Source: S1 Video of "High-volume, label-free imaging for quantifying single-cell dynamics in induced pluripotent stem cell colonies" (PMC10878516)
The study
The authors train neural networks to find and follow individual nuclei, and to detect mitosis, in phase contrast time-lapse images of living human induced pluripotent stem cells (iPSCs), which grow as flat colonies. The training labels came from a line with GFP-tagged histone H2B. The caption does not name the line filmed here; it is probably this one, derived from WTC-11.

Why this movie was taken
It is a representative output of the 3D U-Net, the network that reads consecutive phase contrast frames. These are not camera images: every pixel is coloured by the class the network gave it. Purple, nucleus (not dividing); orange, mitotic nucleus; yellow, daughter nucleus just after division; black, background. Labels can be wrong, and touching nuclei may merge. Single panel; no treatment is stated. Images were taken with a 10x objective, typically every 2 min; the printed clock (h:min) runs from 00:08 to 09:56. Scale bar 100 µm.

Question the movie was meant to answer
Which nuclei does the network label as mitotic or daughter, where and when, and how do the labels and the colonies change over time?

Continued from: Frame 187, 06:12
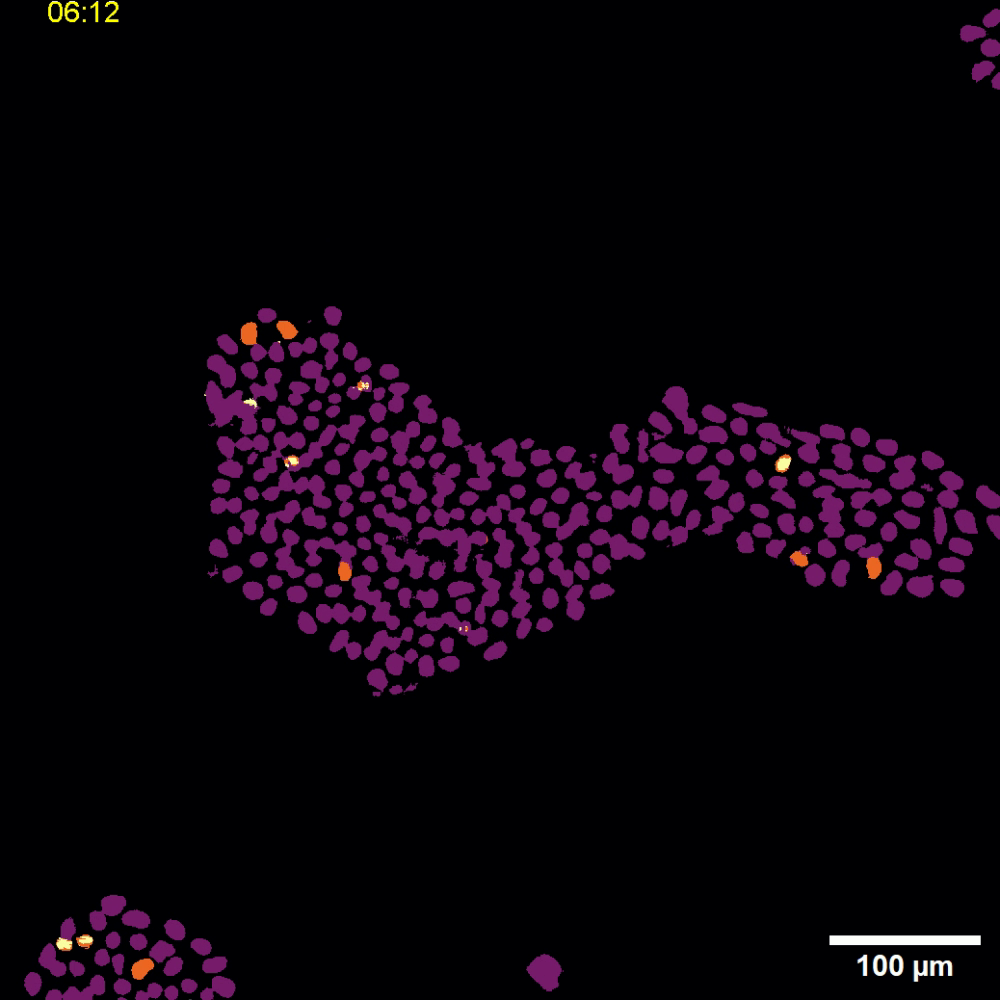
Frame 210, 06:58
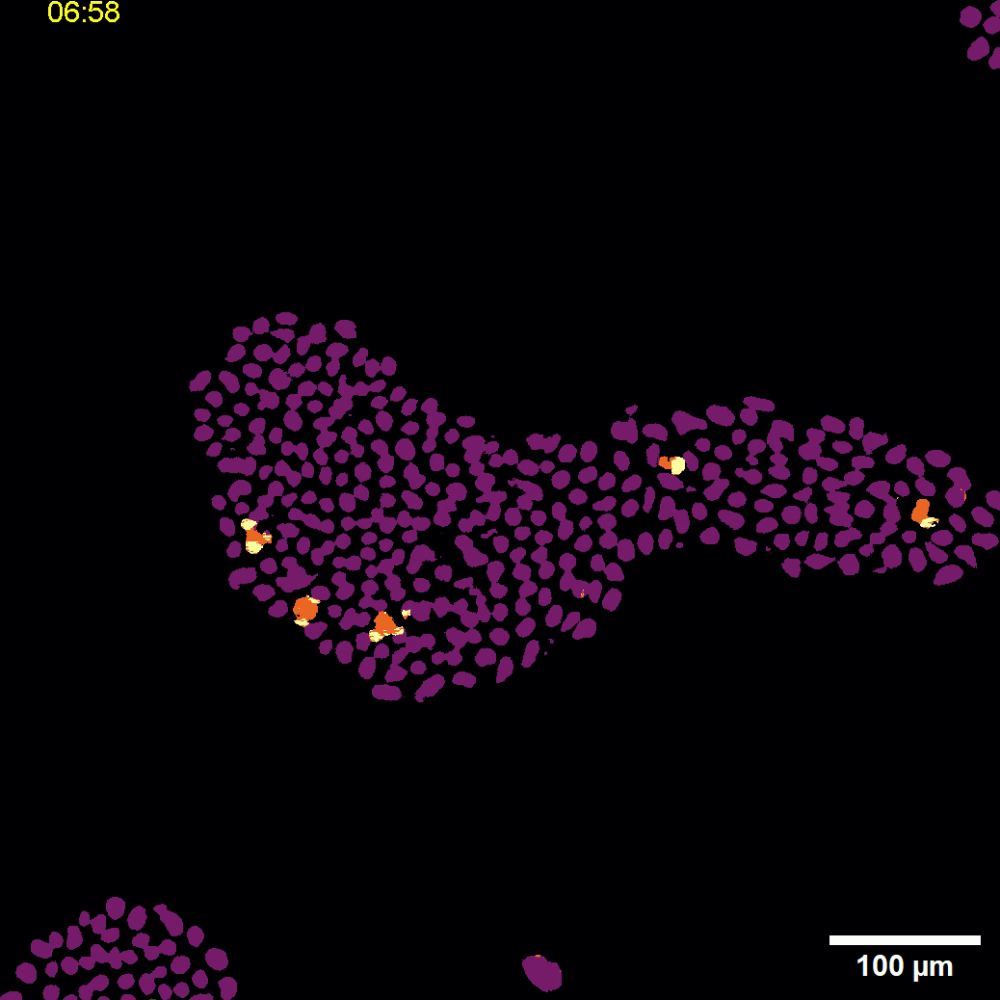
The iPSCs divide more often than before on both sides of the junction, with division label peaking near 06:16 and about a dozen pairs caught in this interval. The two mitotic nuclei at the large colony's upper end give four daughters by 06:20, probably two pairs, and all read as non-dividing by 06:28; this supports a metaphase hold, then rapid exit. Near the junction, a nucleus mitotic at 06:28 has daughter label at both ends by 06:36 and two patches about 20 µm apart by 06:40, as expected when sister chromatids move to opposite poles.

In the smaller colony, two neighbours pair at 06:22 and 06:34, and an upper nucleus mitotic from 06:36 pairs by 06:50. The lower-left colony's remaining mitotic nucleus pairs by 06:24, followed by a lull. In the large colony's interior, nuclei pair at 06:22, 06:40 and 06:46, the last after being mitotic at 06:32–06:42.

By 06:58 three nuclei near the large colony's lower-left margin carry mitotic centres with daughter patches, perhaps anaphases, though neighbours may be mislabelled. That margin has become rounder as cells rearrange, while the junction barely widens. One flank of the returned colony withdraws roughly 14 µm, so its advance was not sustained there.

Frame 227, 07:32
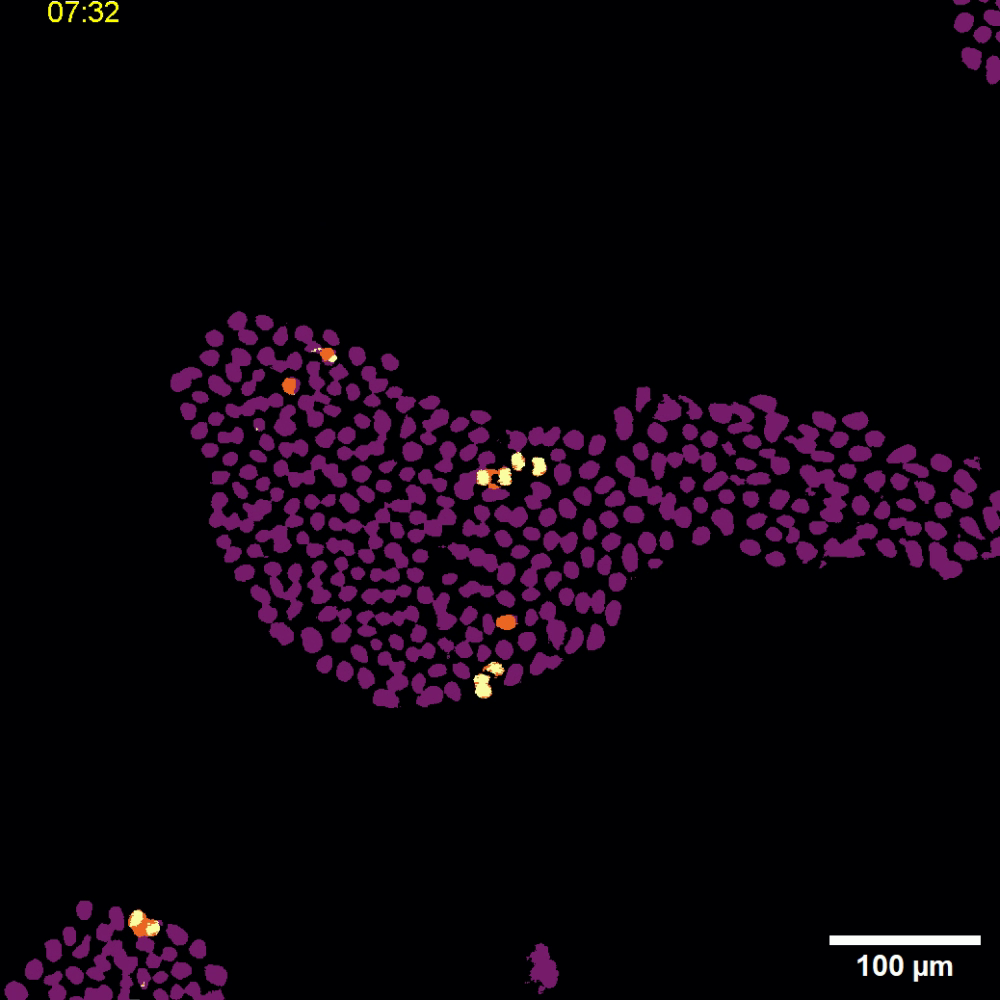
The iPSCs finish one group of divisions, pass through a brief lull with almost no division label at 07:10, and then begin a cluster of new ones, nearly all in the large colony. The three suspected anaphases of 06:58 each show paired daughter label about 14–15 µm apart by 07:02, one with stray patches beside it, so they were probably real; most of the label is gone by 07:06. The smaller colony pairs once at 07:04, then falls quiet.

Two neighbours near the large colony's upper margin by the junction are mitotic as narrow bars by 07:20. They hold until 07:26 and form two pairs by 07:32. A lower-margin nucleus, mitotic from 07:16, divides at the same time. Its daughters lie across the bar's long axis, as do those of the left junction cell, as expected if the bars are metaphase plates and sister chromatids separate perpendicular to them. An upper-left nucleus pairs by 07:26, then reverts.

The lower-left colony's cell has daughter label flanking a mitotic centre, probably anaphase. Three large-colony nuclei remain mitotic. Cells partly fill the junction's lower notch.

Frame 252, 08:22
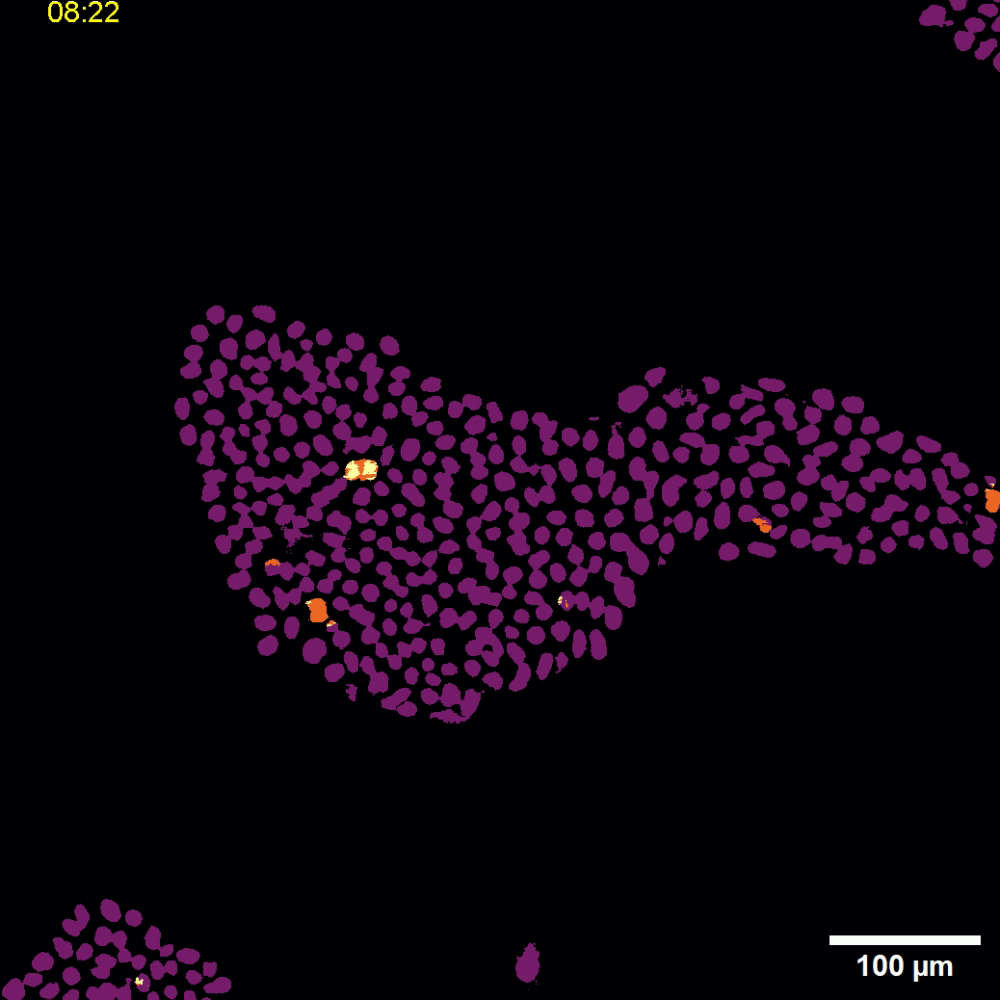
The iPSCs sustain the burst of division, now on both sides of the junction. All three large-colony nuclei mitotic at 07:32 reach daughter label: one near the lower margin pairs by 07:38, the upper-left interior one by 07:46, and the upper-margin one shows a single daughter at 07:36. Two interior nuclei, both mitotic at 07:48, give daughters by 07:56. In the smaller colony, two lower-margin nuclei gain daughter label by 07:56, an upper interior one pairs by 08:00, one near the field edge by 08:10, and an upper-margin one by 08:14. The large colony's lower-margin nucleus pairs by 08:06, and the lower-left colony gains a pair by 08:14.

Two upper interior neighbours divide about 10 min apart; the second still has mitotic label between its daughters at 08:22, probably anaphase. Both separate across their mitotic nucleus, supporting the metaphase-plate reading, though one 07:48 nucleus separates only about 35° from its long axis.

A lower-left nucleus is mitotic throughout from 07:52, perhaps a prolonged metaphase or persistent mislabel; its neighbour loses label without a caught pair. The returned colony advances again, roughly 20 µm, while the junction barely widens.

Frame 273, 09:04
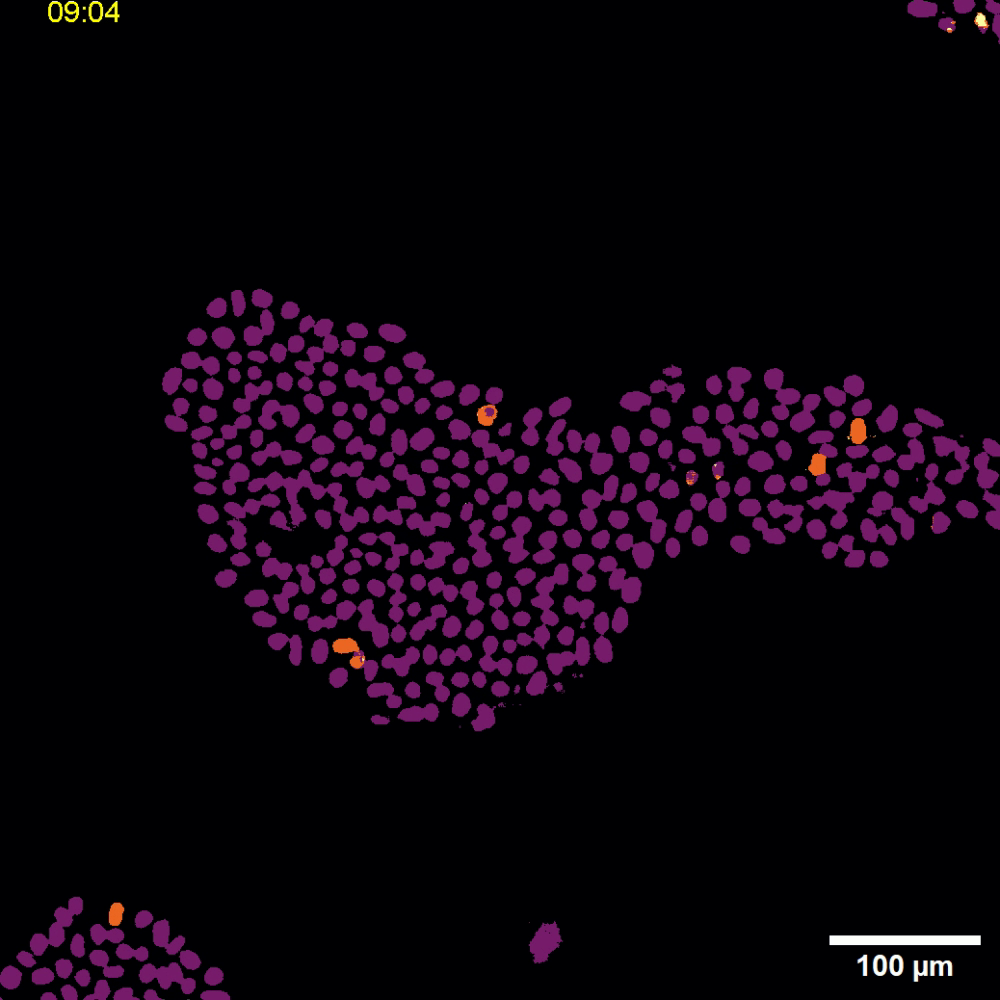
The iPSCs keep dividing singly, and several now run cleanly from mitotic label to daughters. The large colony's lower-left nucleus, mitotic since 07:52, gives a pair about 17 µm apart by 08:28, which favours a prolonged metaphase over a mislabel. An interior nucleus, fully mitotic at 08:44–08:54, pairs by 08:56 and reverts by 09:04. Both divide across the long axis of their mitotic nucleus, again as expected of a metaphase plate.

The smaller colony yields a probable anaphase at 08:36, then a pair near the junction at 08:58, whose two nuclei keep only traces of label by 09:04. The returned colony shows its first clear mitosis, a pair by 09:00, while one side of it spreads several µm and another pulls back about 20 µm. A left-margin nucleus carries mixed mitotic and daughter labels from 08:24 to 08:54 without giving a clear pair, probably a mislabel or an arrested cell.

Mitotic nuclei now stand on both sides of the junction and in the lower-left colony. The large colony's upper-left end spreads about 10 µm outward.

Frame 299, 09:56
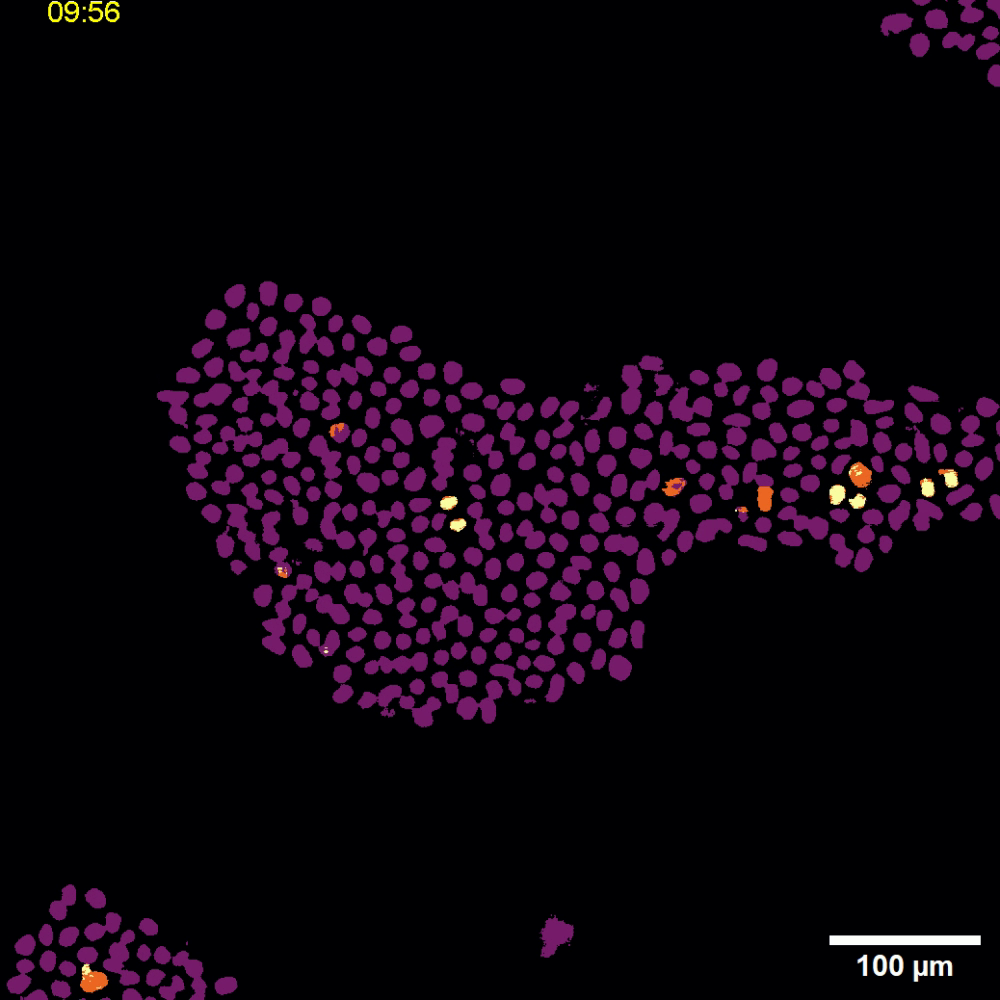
The iPSCs keep dividing asynchronously to the end, most densely now in the former smaller colony, as one continuous sheet. Of its two nuclei mitotic at 09:04, the upper pairs by 09:12; the other shows only one likely daughter. A neighbour, labelled from 09:12 and fully mitotic from 09:20, pairs about 16 µm apart by 09:34 and reverts by 09:38.

Metaphase-plate geometry recurs: near the junction, a bar at 09:38 has daughters flanking a mitotic centre by 09:48, probably anaphase. It separates across the bar's long axis, as does a nucleus paired by 09:56. The large colony pairs at its upper margin and upper-left end by 09:24 and at its lower margin by 09:48; the lower-left colony pairs by 09:14.

In the large colony's interior, a nucleus mitotic from 09:28 gains daughter label at 09:38, reverts, then pairs about 16 µm apart at 09:56, so the early label was probably premature. Its neighbour, mitotic as a bar from 09:26, pairs about 16 µm apart by 09:42.

The junction's upper notch partly fills, and the returned colony advances roughly 17 µm, probably by cell crawling.

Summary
Human iPSCs grow as cohesive sheets in which unsynchronised cells divide while the whole colony crawls and changes shape. At 00:08 almost every nucleus is labelled non-dividing, in one large colony, a smaller neighbour and colonies cut off by the field edge. Divisions then appear singly or in small groups throughout. Daughters typically appear 10–25 min after mitotic label begins (median 14), once after more than 30 min, usually 13–19 µm apart, and soon regain interphase label, probably as chromatin decondenses. Of 74 pairs whose mitotic nucleus was elongated, 56 separated within 30° of perpendicular to its long axis, as expected of a metaphase plate. About 25 clear pairs appear before 05:00 and about 60 afterwards, more than the growth in nuclei would give, though detection may also improve as the sheet spreads. Division label nearly vanishes at 07:10.

The two colonies meanwhile close their gap. Phase contrast of the same field shows a thin process bridging it by about 01:20; facing nuclei are about 6 µm apart at 03:06, a chain links them by 03:52, and the junction is about 65 µm wide at 05:26 and roughly 100 µm at the end. Migration and new cadherin contacts probably drive this, but cadherin is not shown. Distances use this movie's scale bar; the companion movie's bar would make them about a fifth larger.

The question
The movie answers largely. Mitotic and daughter labels appear in the interior and at the margins of the large, smaller and lower-left colonies from start to finish, and once in a corner colony that leaves the field around 03:30 and returns from 04:54. Clear sequences include 02:28–02:40, 06:04–06:20, 07:20–07:32 and 08:44–08:56, where mitotic nuclei become daughter pairs and revert. Many brief pairs last only 4–8 min. Accuracy is less clear: the 05:26 interior nuclei show one labelled daughter each, and a left-margin nucleus holds mixed labels from 08:24 to 08:54 without a pair. Without H2B images, missed divisions and false labels cannot be counted, and fused nuclei prevent a reliable mitotic rate.

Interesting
Neighbouring cells sometimes divide within minutes of each other (01:20, 05:46, 07:32). This is not clearly above chance: nine of the clear pairs lie within 40 µm and 10 min of another, counted as couples, against about six when division times are shuffled. Sisters in step remain possible but unproven; longer lineage tracking would test this.

The smaller colony narrows by about a third between 00:08 and 05:26 while lengthening. The companion movie's wider view shows it extending at both ends, and meeting a third colony outside this field between 06:38 and 08:18. A cell bridge exists before the nuclei approach, so pulling through that contact may help draw the colony out, alongside crawling. The shape change is fairly certain, the mechanism is not. Traction force microscopy, cutting the bridge, and blocking E-cadherin or myosin II would help.

The solitary body between colonies gains division label most strongly at 00:24–00:38 and again at 05:12–05:34, without a labelled pair. Phase contrast shows a living, blebbing cell that rounds up brightly during the first episode, and in the longer companion movie it later spreads with several tracked nuclei, so debris or simple death is unlikely. Rounding may mislead the network, or it may be attempting abnormal divisions. H2B-GFP imaging would distinguish these.

